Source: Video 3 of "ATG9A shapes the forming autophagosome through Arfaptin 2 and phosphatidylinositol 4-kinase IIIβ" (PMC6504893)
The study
The authors use cultured human HEK293 cells to ask what ATG9A, a multispanning membrane protein needed for autophagy, supplies to forming autophagosomes during amino acid starvation. They combine isolation of ATG9A-positive membranes, protein depletion and imaging.

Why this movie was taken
To follow the lipid kinase PI4KIIIβ alongside ATG9A and an autophagy initiation marker in a living cell. The cell stably expresses GFP-ATG13 (a ULK1/2 complex subunit, marking early sites of autophagosome formation) and mRFP-ATG9A, and is transiently transfected with iRFP-PI4KIIIβ. It is in amino acid-free Earle's saline at 37°C. Single merged panel: GFP green, mRFP red and, presumably, iRFP blue (colours are not stated); overlap of all three would look white. Airyscan confocal, 63× objective. Stated timing is 3 s per frame over 2 min, though the file has about 35 frames; no clock is printed. The scale bar is unlabelled, probably 5 µm as in the matching figure.

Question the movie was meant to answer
Where are PI4KIIIβ, ATG9A and ATG13 relative to one another in a starved cell, and does this change over time?

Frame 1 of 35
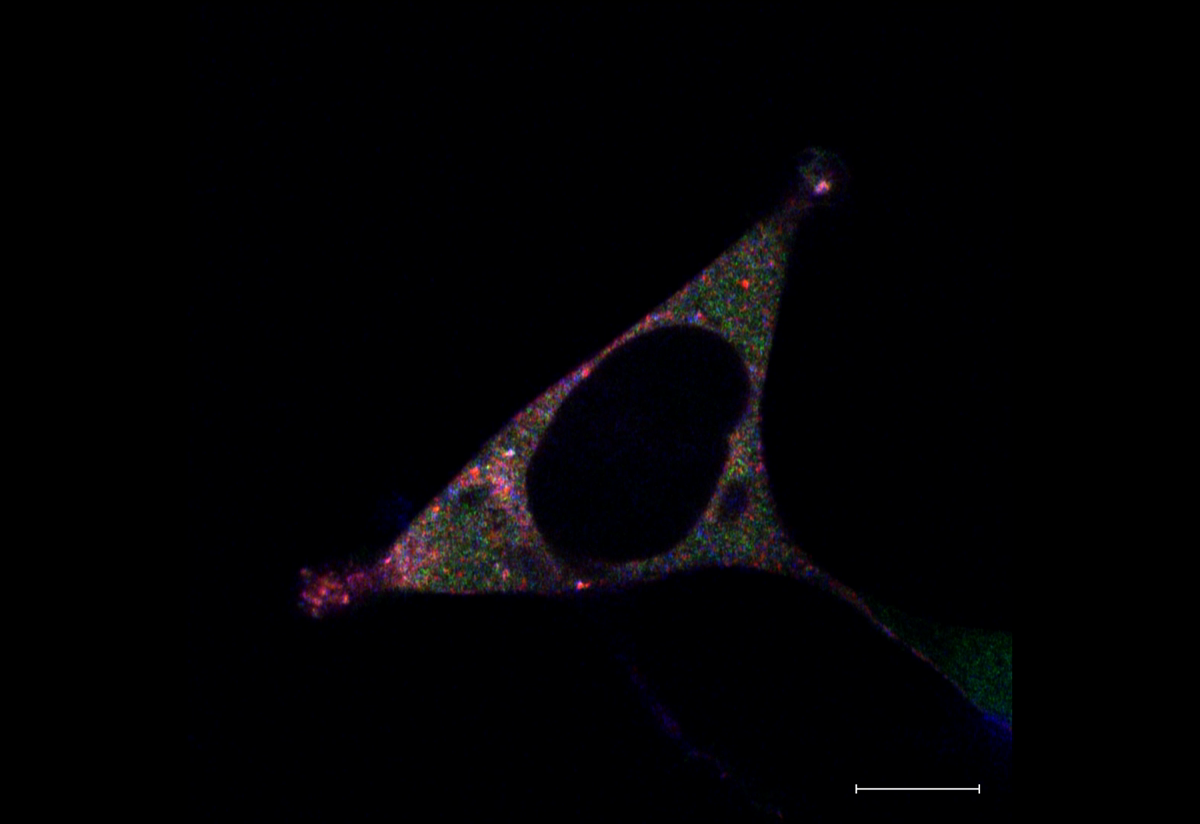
Amino acid starvation normally shuts off mTORC1, freeing the ULK complex, including ATG13, to gather at ER-associated sites where autophagosomes begin. ATG9A travels in small vesicles from the Golgi and endosomes and visits these sites. PI4KIIIβ, best known at the Golgi, makes PI4P, a lipid that recruits effector proteins and can mark a membrane for remodelling. The experiment asks whether ATG9A vesicles could bring this kinase to initiation sites, which would require the three proteins to meet there.

This cell is already starved, but most of its ATG13 is still dispersed through the cytosol, with few distinct assemblies in this optical section. All three proteins are largely excluded from the nucleus. ATG9A sits in many small puncta, consistent with a vesicle pool, and is enriched beside the nucleus, along the cell margin and in the cell's narrow tips. PI4KIIIβ is grainy throughout the cytoplasm. A few compact spots, notably one in the cytoplasm beside the nucleus and one in a cell tip, carry signal from all three markers, so they are candidate sites of convergence. One frame cannot separate a shared membrane from vesicles passing within the resolution limit; persistence or joint movement would strengthen the case. The neighbouring cell shows mainly ATG13, probably because it took up little PI4KIIIβ plasmid and expresses less ATG9A.

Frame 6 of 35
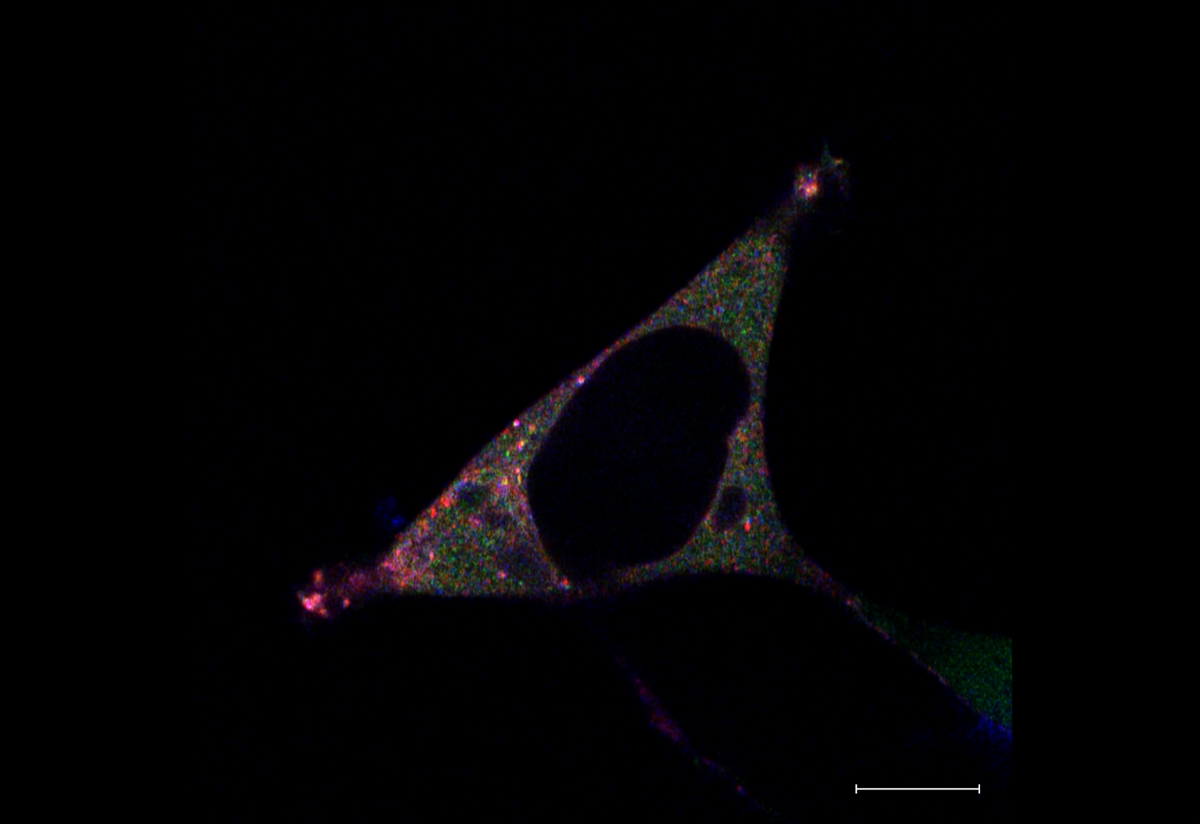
ATG9A vesicles are exchanging rapidly, while the regions where they gather change more slowly. Over about 15 s, single ATG9A puncta come and go, and fewer than half have a close counterpart 3 s later; the isolated one in the upper cytoplasm is gone within a frame, probably carried out of this thin optical section. The ATG9A-rich cluster beside the nucleus persists but keeps rearranging, as expected of a trafficking hub, possibly Golgi or recycling endosome. A second patch, rich in ATG9A and PI4KIIIβ with weaker ATG13, gathers at the cell margin over the first 6 s, holds for about 6 s more, then loses most of its PI4KIIIβ. The kinase can therefore share an ATG9A gathering area for several seconds and then leave it, or move out of focus.

The compact three-marker spot seen at the start holds its place for about 6 s while its ATG13 fluctuates, then cannot be told apart from new puncta. One of these carries ATG13 with ATG9A, and another now carries ATG9A with PI4KIIIβ; a vesicle moving between channel exposures could look split or mixed. The mixed-signal spots in the cell tips last longer, though crowded membrane there could produce overlap. ATG13 remains mostly dispersed, with no assembly visibly growing.

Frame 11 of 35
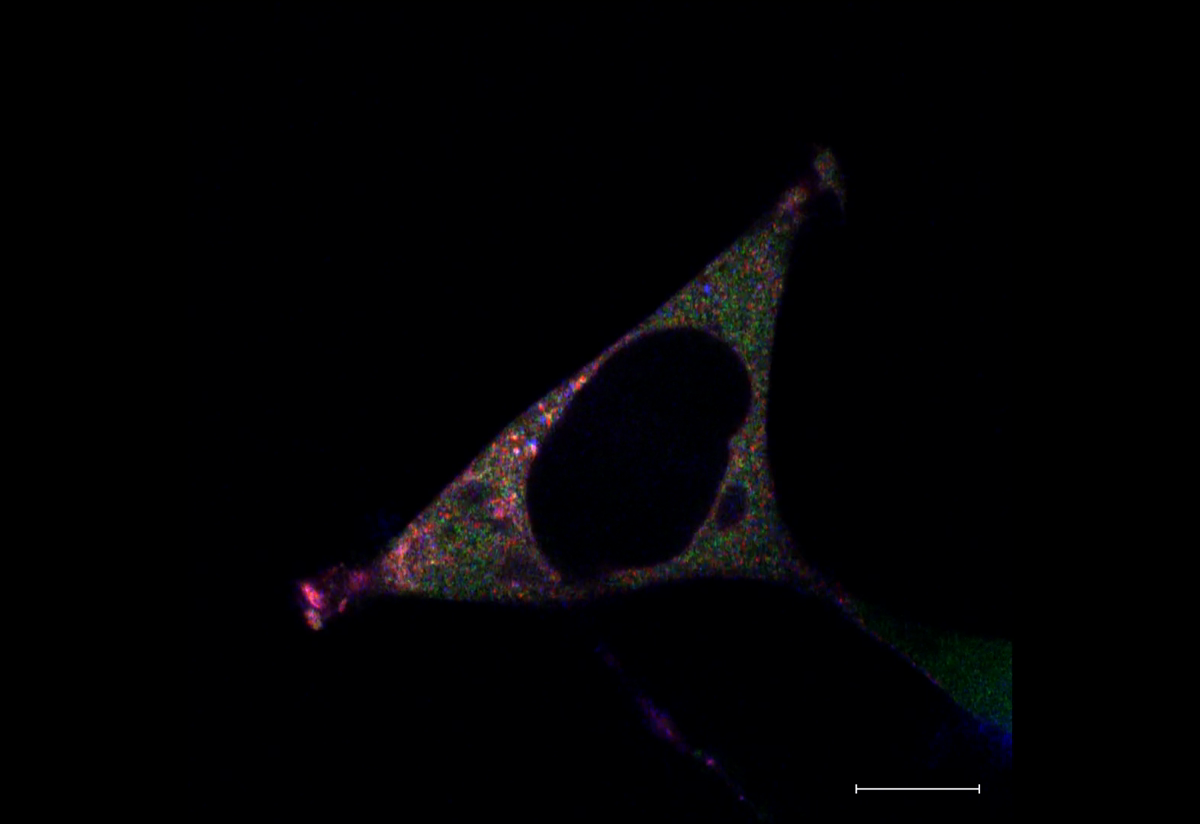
The three proteins now give their strongest sign so far of meeting at a lasting site. In the narrow cytoplasm between nucleus and cell margin, a compact spot carrying ATG9A, PI4KIIIβ and ATG13 signal holds almost the same position for about 9 s, then shows mainly ATG9A and can no longer be picked out. A second spot just deeper in the cytoplasm stays near one place through the interval, although its marker mix fluctuates. Holding still suggests tethering, possibly to ER, better than chance crossing does, but signal this weak cannot prove a shared membrane.

PI4KIIIβ also gathers beside the nucleus next to these spots and appears briefly in the upper cytoplasm with little ATG9A, close to where an ATG9A punctum lay 3 s earlier. Nearly every distinct PI4KIIIβ punctum here has ATG9A within about a quarter of a micrometre in the next frame, more often than in the same frame. The channels were therefore probably exposed in turn, and a moving ATG9A vesicle carrying the kinase can look like separate puncta. ATG13 flashes as a small punctum between the two sites without visibly growing. The upper tip's bright cluster fades and rearranges, so the earlier impression of lasting overlap there weakens; the opposite tip keeps its ATG9A-rich membranes.

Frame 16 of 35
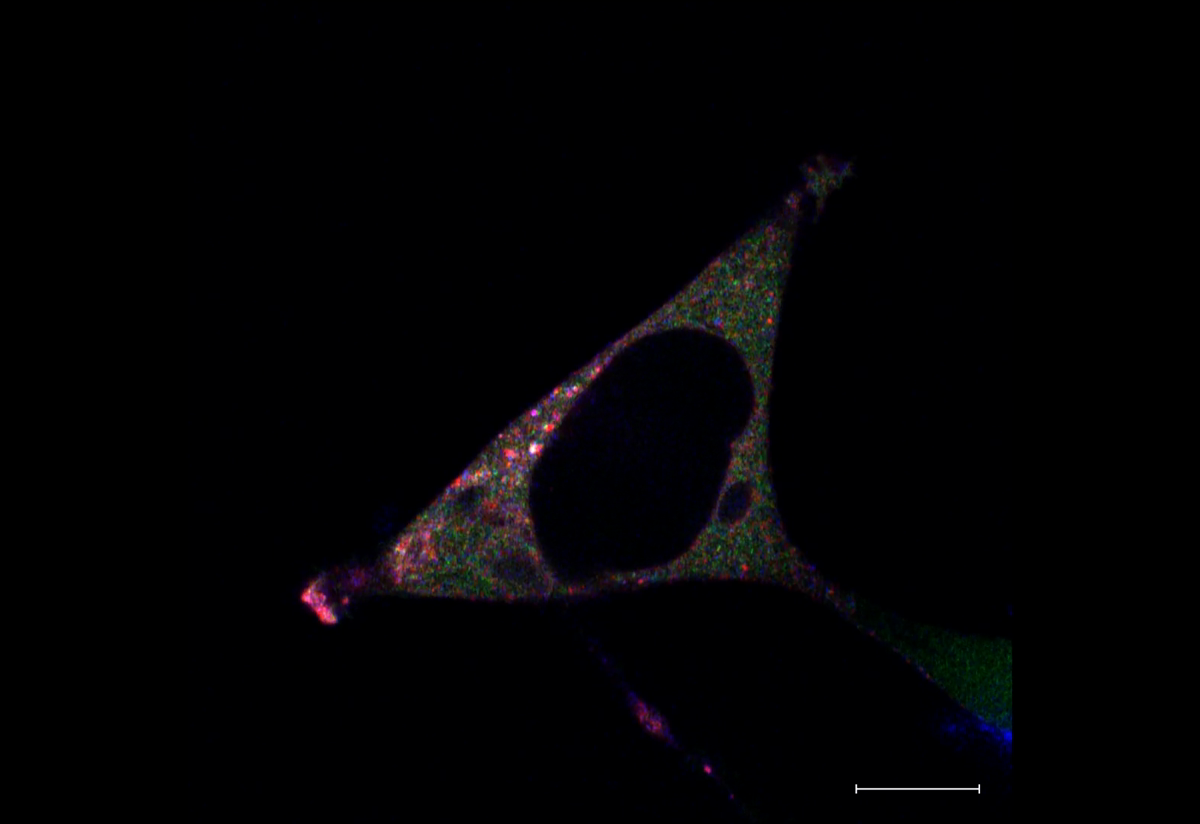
One site where ATG9A and PI4KIIIβ meet now looks stable. Against the nucleus, in the narrow cytoplasm, a compact spot carries both proteins in every frame for about 15 s, while the smaller ATG9A puncta around it rearrange from frame to frame. It whitens as ATG13 signal overlaps, most clearly at the end, but the mix fluctuates, so ATG13 may be binding and leaving or just near the detection limit. The PI4KIIIβ gathering noted earlier beside the nucleus is probably part of this site. Such persistence favours a tethered membrane or vesicle cluster over chance crossing, though a Golgi or endosomal element remains possible.

Toward the margin, a small punctum late in the interval carries ATG9A and PI4KIIIβ with little ATG13, as expected if the kinase can travel with ATG9A before or without initiation machinery. An ATG9A–ATG13 punctum in the upper cytoplasm lasts only one frame. The deeper perinuclear ATG9A cluster fades, so it is less fixed than I suggested; it may have dispersed or left the focal plane.

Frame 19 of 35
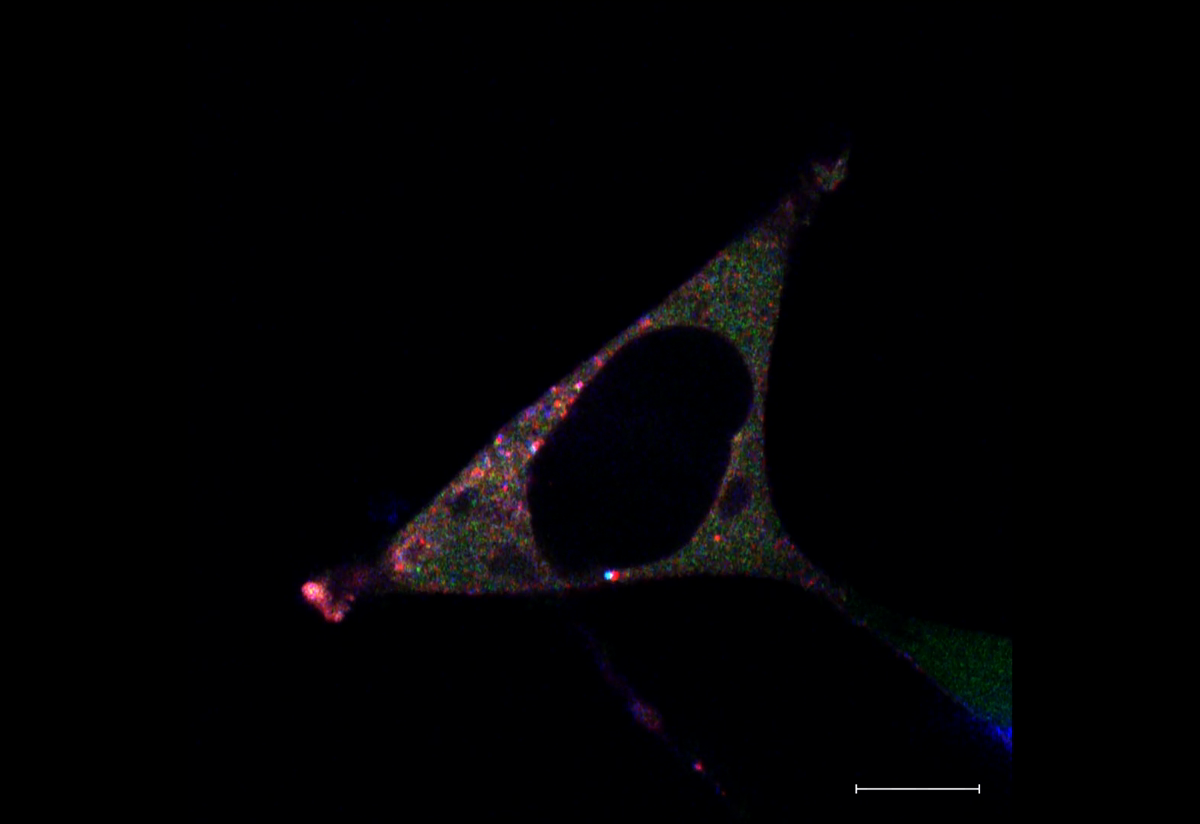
All three proteins now converge brightly in a second place, the thin strip of cytoplasm on the far side of the nucleus from the cell tip-to-tip margin. Over about 6 s, a faint spot of ATG13 and PI4KIIIβ becomes one of the brightest structures in the cell. The three signals climb almost together, ATG13 lagging by a frame at most, which looks more like a preformed structure arriving here or in the focal plane than like proteins recruited one after another. ATG13 lies with ATG9A in one frame and with PI4KIIIβ in the next, while ATG9A stays slightly to one side. But ATG9A then sits where PI4KIIIβ was 3 s earlier, as expected if one moving structure was caught at successive channel exposures. An ATG9A vesicle docked at an adjoining initiation site remains possible but is not needed to explain the offset.

A similar mixed cluster appears above the nucleus for two frames, then goes, consistent with brief visits. At the perinuclear site, ATG9A and PI4KIIIβ remain together in every frame while ATG13 weakens and partly returns, so the kinase–ATG9A pairing there lasts better than the contact with ATG13.

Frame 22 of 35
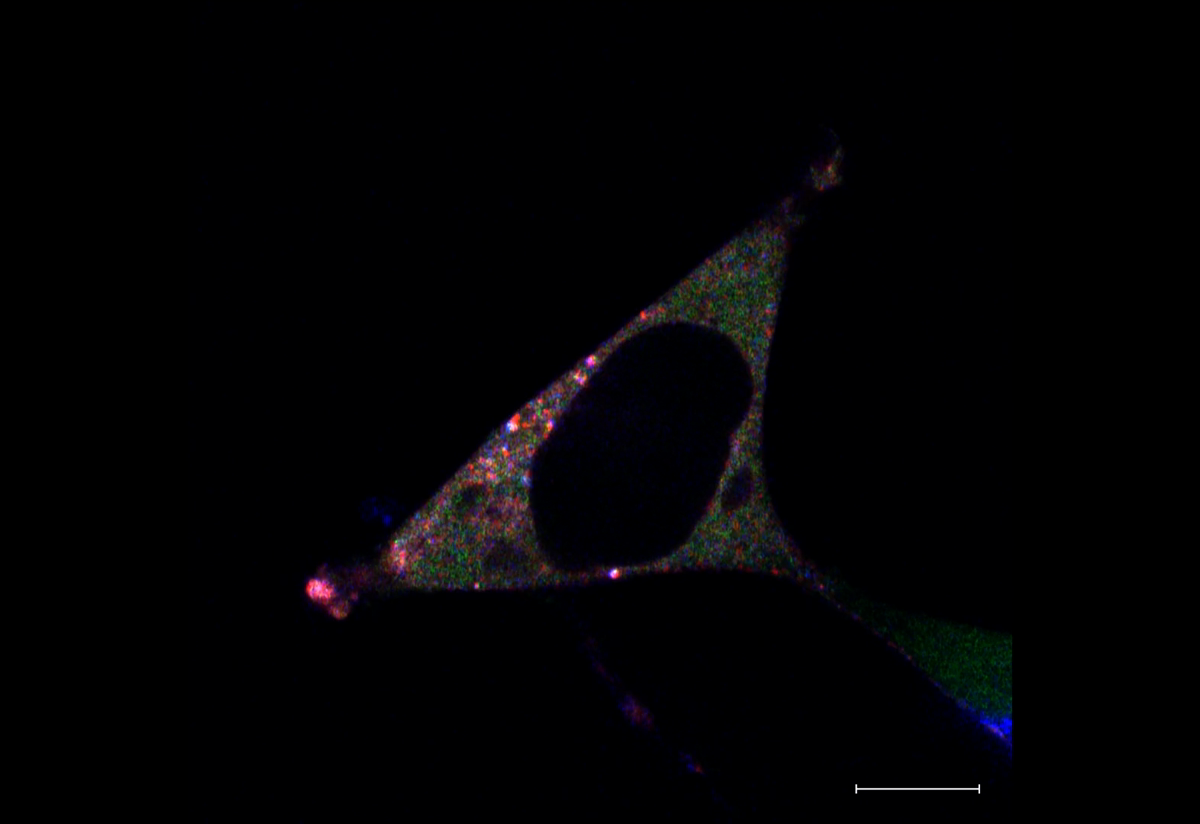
The three proteins probably share one small, moving structure in the thin strip of cytoplasm beneath the nucleus. ATG13 and PI4KIIIβ lie together on one side of ATG9A at first, swap to its other side within about 3 s, then overlap it more tightly in the last two frames, with little net displacement. Each time, ATG9A turns up almost exactly where PI4KIIIβ was in the frame before. A single vesicle jiggling back and forth and then slowing, caught by one channel after another, gives this pattern; two docked membranes would have to turn around each other in step with the imaging. Staying local for several frames suggests confinement or loose tethering, while ATG13's presence makes an initiation site plausible.

Across the nucleus, a second bright ATG13–PI4KIIIβ spot beside ATG9A appears at the cell margin and remains for two frames. Another mixed spot, richer in ATG9A and PI4KIIIβ, does the same farther along. The older perinuclear site is vacated, and an ATG9A–PI4KIIIβ spot now lies a little farther along the nucleus, perhaps the same one having moved. Convergence therefore recurs in this ATG9A-rich region rather than at one fixed point.

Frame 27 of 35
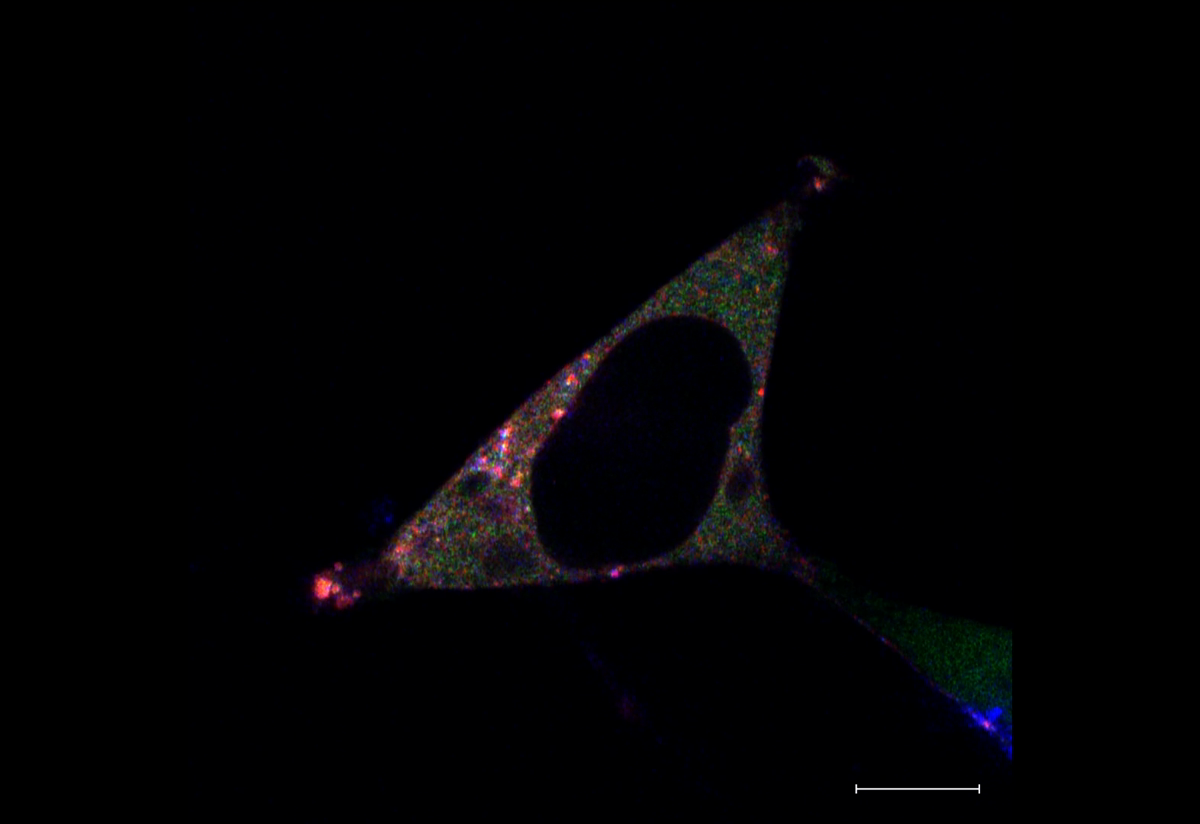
ATG9A and PI4KIIIβ stay together beneath the nucleus while ATG13 leaves the spot. ATG13 falls by about a third in the first 3 s while ATG9A holds its level, and within about 6 s ATG13 is barely above the surrounding cytosol. ATG9A and PI4KIIIβ then remain together, somewhat dimmer, for at least another 9 s with little net displacement. A shift in focus should have dimmed ATG9A as well, so ATG13 probably dissociated first, although focus may contribute to the later dimming. ATG13 was strong here for only about 10 s and the spot never visibly grows, which weakens my suggestion that it is an initiation site and better fits kinase-bearing ATG9A membrane that ATG13 meets briefly.

At the opposite cell margin, the bright mixed spot shows ATG13 over ATG9A about 3 s later, with PI4KIIIβ displaced to the other side; ATG9A occupies that displaced position in the next frame, again as one moving structure would. Mixed puncta continue near here to the end of the interval, but crowding prevents following one with confidence. Against the nucleus, another three-marker spot lasts about two frames before ATG9A dominates there. New mixed puncta gather nearby by the end, so convergence keeps recurring in this ATG9A-rich region.

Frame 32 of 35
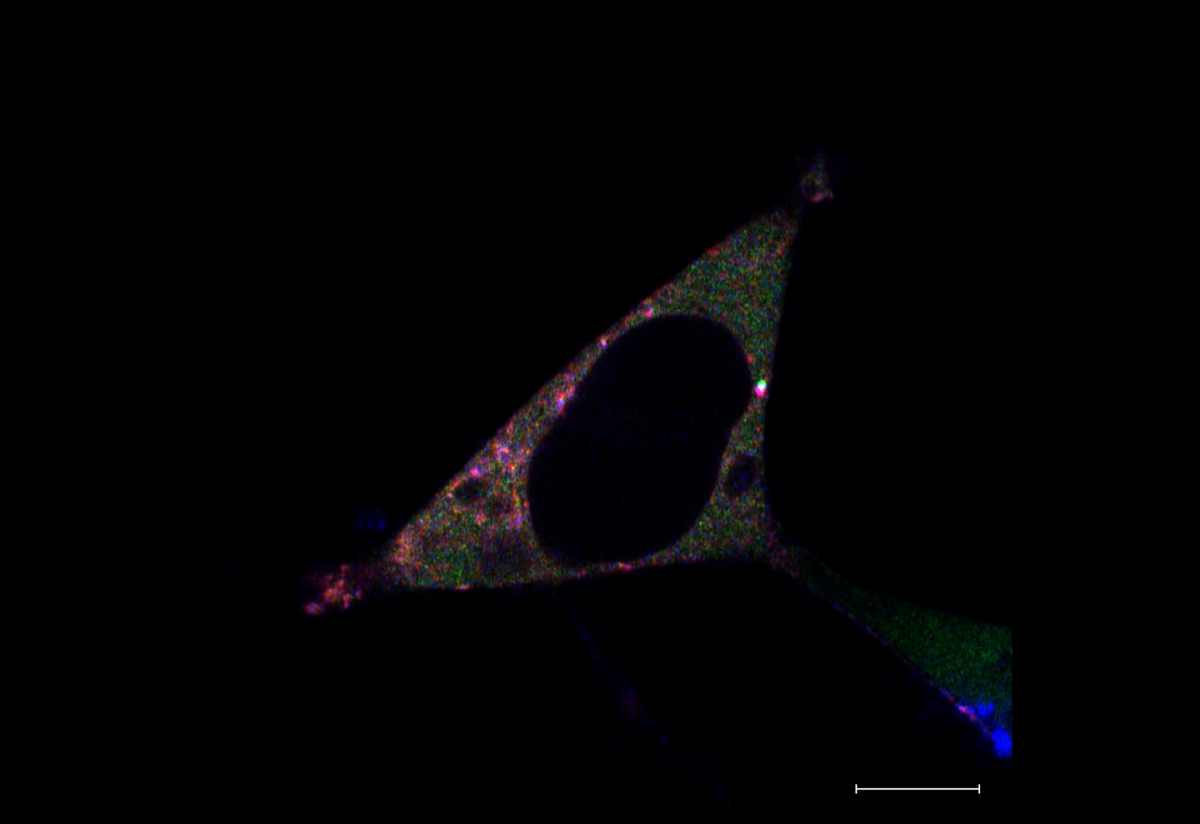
ATG9A, PI4KIIIβ and ATG13 meet in a new bright spot in the thin cytoplasm on the nucleus's far side. ATG9A puncta pass through this strip earlier, and PI4KIIIβ appears there one frame ahead, but within about 3 s all three are at full strength. If PI4KIIIβ is the last channel exposed in each frame, its apparent lead is simply when the structure came into view, so this is more like a preformed structure moving in, or into focus, than gradual assembly. ATG9A with PI4KIIIβ extends to one side of the overlap, so adjoining membranes or motion between exposures remain possible. One frame cannot show persistence.

Beneath the nucleus, ATG13 returns to the spot for a single frame at about half its earlier peak. ATG9A and PI4KIIIβ then look separated, but ATG9A shows up 3 s later close to where PI4KIIIβ had been, with weak PI4KIIIβ on it, before the spot is lost. One kinase-bearing membrane breaking loose and moving off explains this better than the two proteins parting.

The ATG9A-rich region along the nucleus keeps exchanging mixed puncta. Its deeper cluster loosens, leaving a small ring of ATG9A and PI4KIIIβ for the last two frames, possibly an endosome or grouped vesicles. With little ATG13 on it, the ring is not clearly a forming autophagosome.

